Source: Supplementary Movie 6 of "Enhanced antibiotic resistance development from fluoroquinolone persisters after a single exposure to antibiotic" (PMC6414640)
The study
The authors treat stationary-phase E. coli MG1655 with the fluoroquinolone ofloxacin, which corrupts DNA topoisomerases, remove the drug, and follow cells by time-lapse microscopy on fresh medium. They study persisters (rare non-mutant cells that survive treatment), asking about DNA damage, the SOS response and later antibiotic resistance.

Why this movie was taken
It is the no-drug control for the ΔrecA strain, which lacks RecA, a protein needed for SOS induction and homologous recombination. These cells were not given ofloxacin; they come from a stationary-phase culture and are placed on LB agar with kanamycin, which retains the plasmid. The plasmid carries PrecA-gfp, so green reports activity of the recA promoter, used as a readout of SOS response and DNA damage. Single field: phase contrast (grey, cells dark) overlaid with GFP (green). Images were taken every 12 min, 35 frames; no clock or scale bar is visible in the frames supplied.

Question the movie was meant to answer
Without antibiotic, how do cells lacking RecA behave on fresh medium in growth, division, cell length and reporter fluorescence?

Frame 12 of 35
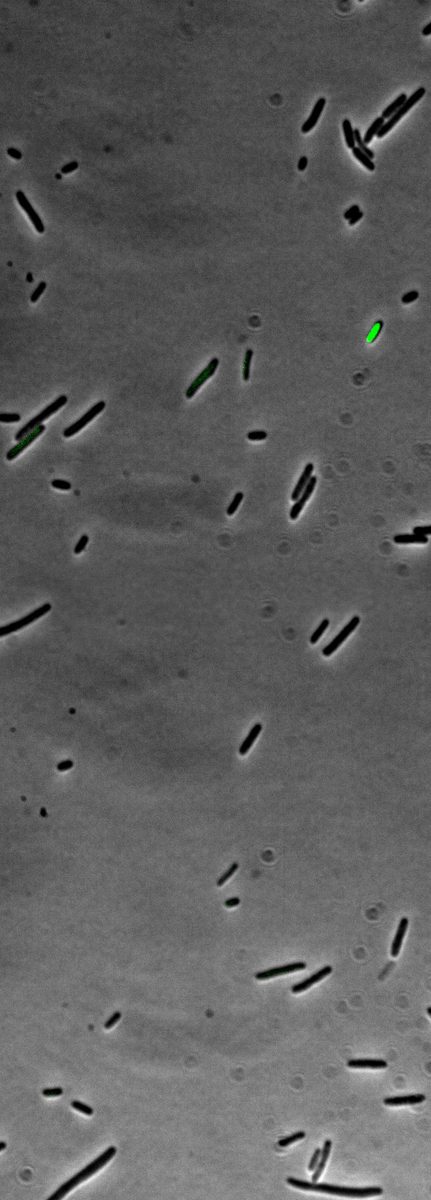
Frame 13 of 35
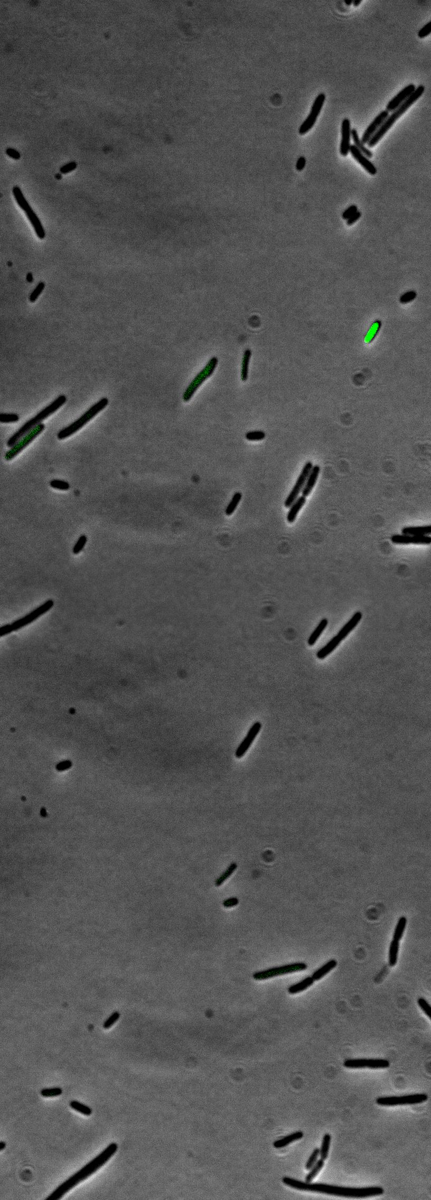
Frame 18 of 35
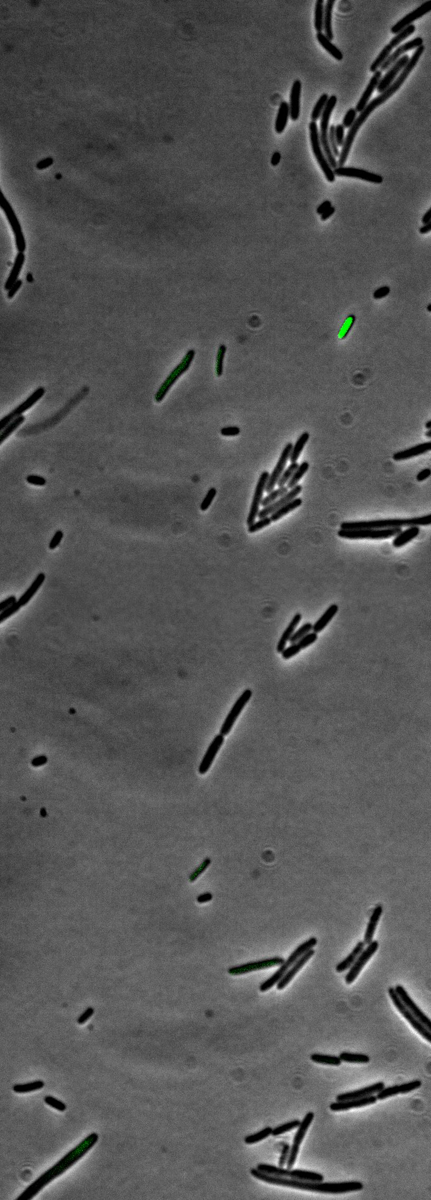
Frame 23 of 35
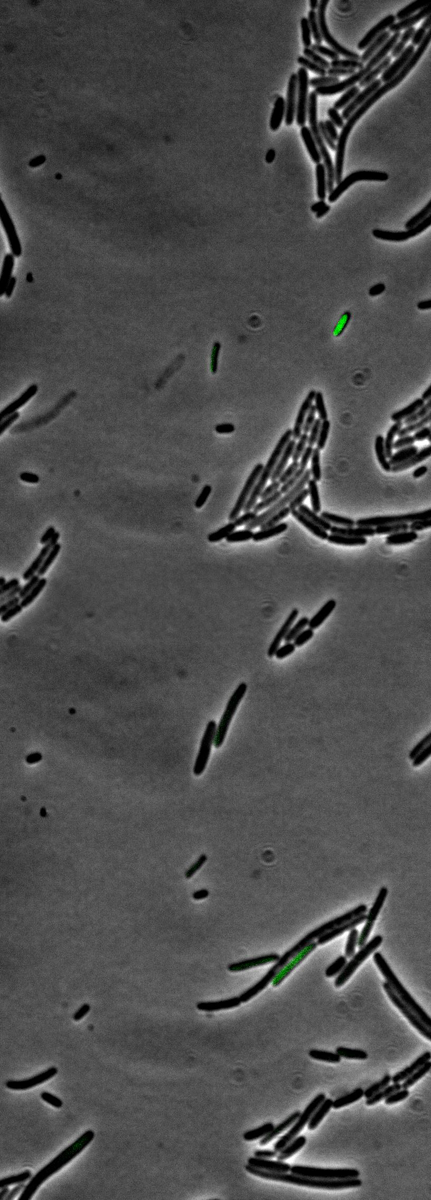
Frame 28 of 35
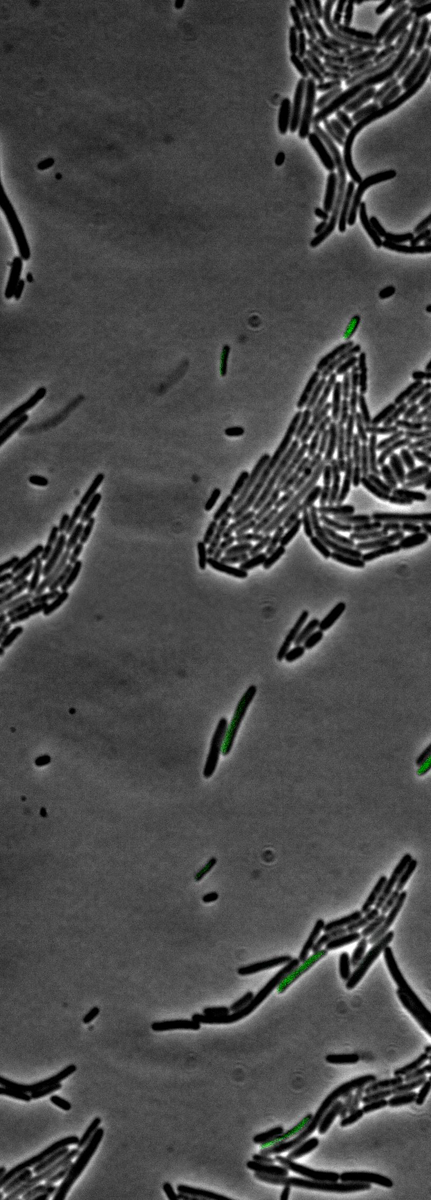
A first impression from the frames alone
Apparent sister cells take opposite fates: one stalls, gains reporter signal and vanishes, the other filaments and founds the ribbon. The founder constricts at frame 13 and its two halves lie side by side by frames 15-17. One line then lengthens into an S-shaped cell or chain (frames 19-21), which splits into many rods and becomes the growing ribbon. The neighbouring rod, apparently its sister, lengthens only slightly, gains PrecA-gfp from about frame 20, stays bright to frame 29 and has lost all signal at frame 30. Both share the same mother, agar, kanamycin and contact, so the cause probably lies inside the cell. A break in one of two sister chromosomes would be inherited by one daughter only. Without RecA, RecBCD is known to degrade such DNA, and recA cultures contain DNA-less cells. Loss of the LexA gene and protein while the plasmid persists could then derepress the reporter without RecA. That last step is a guess.

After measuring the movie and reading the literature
Without RecA, twin bacteria meet opposite fates
In one of four drug-free sister pairs examined in E. coli lacking the DNA-repair protein RecA, one newborn slowed, never divided, lit up the DNA-damage reporter and disappeared about three hours after birth, while its twin founded a growing colony.

What decides the cause cannot be tested here: the film has no DNA marker, no LexA signal and no constitutive reporter. What can be seen is one sister pair, the only one of four examined that shows the whole sequence.

The founder is isolated and splits at mid-cell at frames 13-14; its halves slide side by side. They are true sisters. They are born equal, 34 and 33 pixels long, and are still equal one frame later. By frame 18 one is 80 pixels and the other 50, a doubling time of about 38 against 87 minutes. The fast sister reaches about 100 pixels, as a long cell or chain, and founds the ribbon. The slow sister does not stop at once, as the first reader thought: it roughly doubles in length, levels off near 68 pixels and never divides.

Green is absent along it through frame 17, appears near 20, peaks at 24-25, declines and is gone at 30. The body goes too, but neighbours cover the spot, so lysis is likely and not shown. Three exposed green cells elsewhere become pale ghosts in one step.

A shared mother and surroundings suggest a difference inherited at division. Chromosome loss or breakage in one sister is the natural candidate: 5-10% of growing recA cells are anucleate, and one-sided daughter failure after terminus loss has been followed in recombination mutants, with counts for recA. Slowing while elongating would fit genome limitation (abstract). This remains inference, about even odds.

The green is harder. It may be derepression after LexA loss, or stable GFP and plasmid accumulating in a slow cell; display scaling prevents a calculation. In a second pair both sisters appear to stop and one greens, so arrest alone may not suffice.

Several counts go against a fixed programme. Only one sister greens in three of four pairs, but only one of those three then disappears. A daughter in the right-hand family stays undivided and hardly greens; a left-edge sister greens and fades without dying in view; a bright small cell and a faintly green founder persist.

Controls help little. Untreated lexA3 cells lose green and do not regain it; untreated wild type greens early and fades, slow cells staying greenest. Scaling differs, no lineages were traced there, and no second untreated recA-deletion movie exists.

The paper plots these cells only to about 150 minutes and stops at division; the image of Supplementary Fig. 5a was not viewed. The split fate is one clear example of a known kind. The reporter rise without RecA is the less familiar part and rests on one full case.

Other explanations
1. Green is mainly reduced dilution of stable GFP (basal leak or more plasmid per cell) in a slow cell: about 50% for the reporter part only. For: green follows slowing; slow cells in untreated wild type also keep green longest; the display floor hides the starting level. Against: in pair (230,730) both sisters appear arrested and one greens (1 pair, lengths not traced frame by frame); another cell brightens while still elongating (91->120 px, 48->137 units, frames 15-17).
2. Founder damage from stationary phase or imaging light: about 20%. For: many founders never grow. Against: the equally lit sister thrives. It could be the source of the lesion rather than a separate explanation.
3. Kanamycin or plasmid mis-partition: about 10%. For: slowing growth. Against: the loser then makes much plasmid-borne GFP. The deletion was built with a kanamycin cassette; whether it was retained was not established.
4. For the loss at frame 30 only, displacement out of focus rather than lysis: about 15%. For: ribbon rods sweep through and no ghost is seen. Against: the three exposed losses are one-step ghosts.
5. Mistaken sisterhood: under 3%; the division is visible.

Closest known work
Nearest opened: PMC5862497: chromosome-terminus loss at division gives a generally non-dividing daughter and a growing sister; recA mutants 7.0% initial, 37.2% transmitted. Same: one-sided daughter failure in recombination mutants. Differs: locus foci, no SOS reporter or death. Left as new: only the late PrecA-gfp rise before disappearance in a cell without RecA, 1 case.
PMC7326373 (opened): review; 5-10% of exponential recA cells anucleate. Population data.
PMC10051365 (opened): anucleate cells and segregation defects after induced damage, lower in recB. No sister reporter traces.
PMC2994835 (opened, keywords gave no match; abstract): heterogeneous LexA-regulated gfp fusions. No sister fates in what I read.
PMC11666246 (not opened, abstract): genome dilution limits growth in replication-arrested cells.
PMC6414640 (source, opened): event not described.

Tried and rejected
Mistaken lineage: rejected by the visible division. Drift or splice as the cause of the frame-30 loss: rejected. Proof of lysis by contrast-stretched phase: failed, neighbours cover the site. Promoter activity from the green rise: abandoned, display floor and unknown scaling. Green counts in Movie 5 (treated recA deletion): invalid, green background exceeds the threshold everywhere; ghosts seen there by eye.
Went against a 'green means doomed' rule: the brightest early small cell near (371,331) fades but remains at frame 30; the left-edge sister dims without dying in view; the right-family cell green at frames 23-27 stays visible; the neighbouring long founder is weakly green from frame 12, stays undivided and is still dark-bodied at 35. In the bottom ribbon a cell without visible green appears to turn pale at frames 22-24 (by eye), so loss may not need green. Axis green at frame 18 was mis-sampled.
Not run: frame-by-frame lengths of the other three pairs, lineages in other movies, Supplementary Fig. 5a image. First script failed; opening Movie 4 was refused as calls ran out.

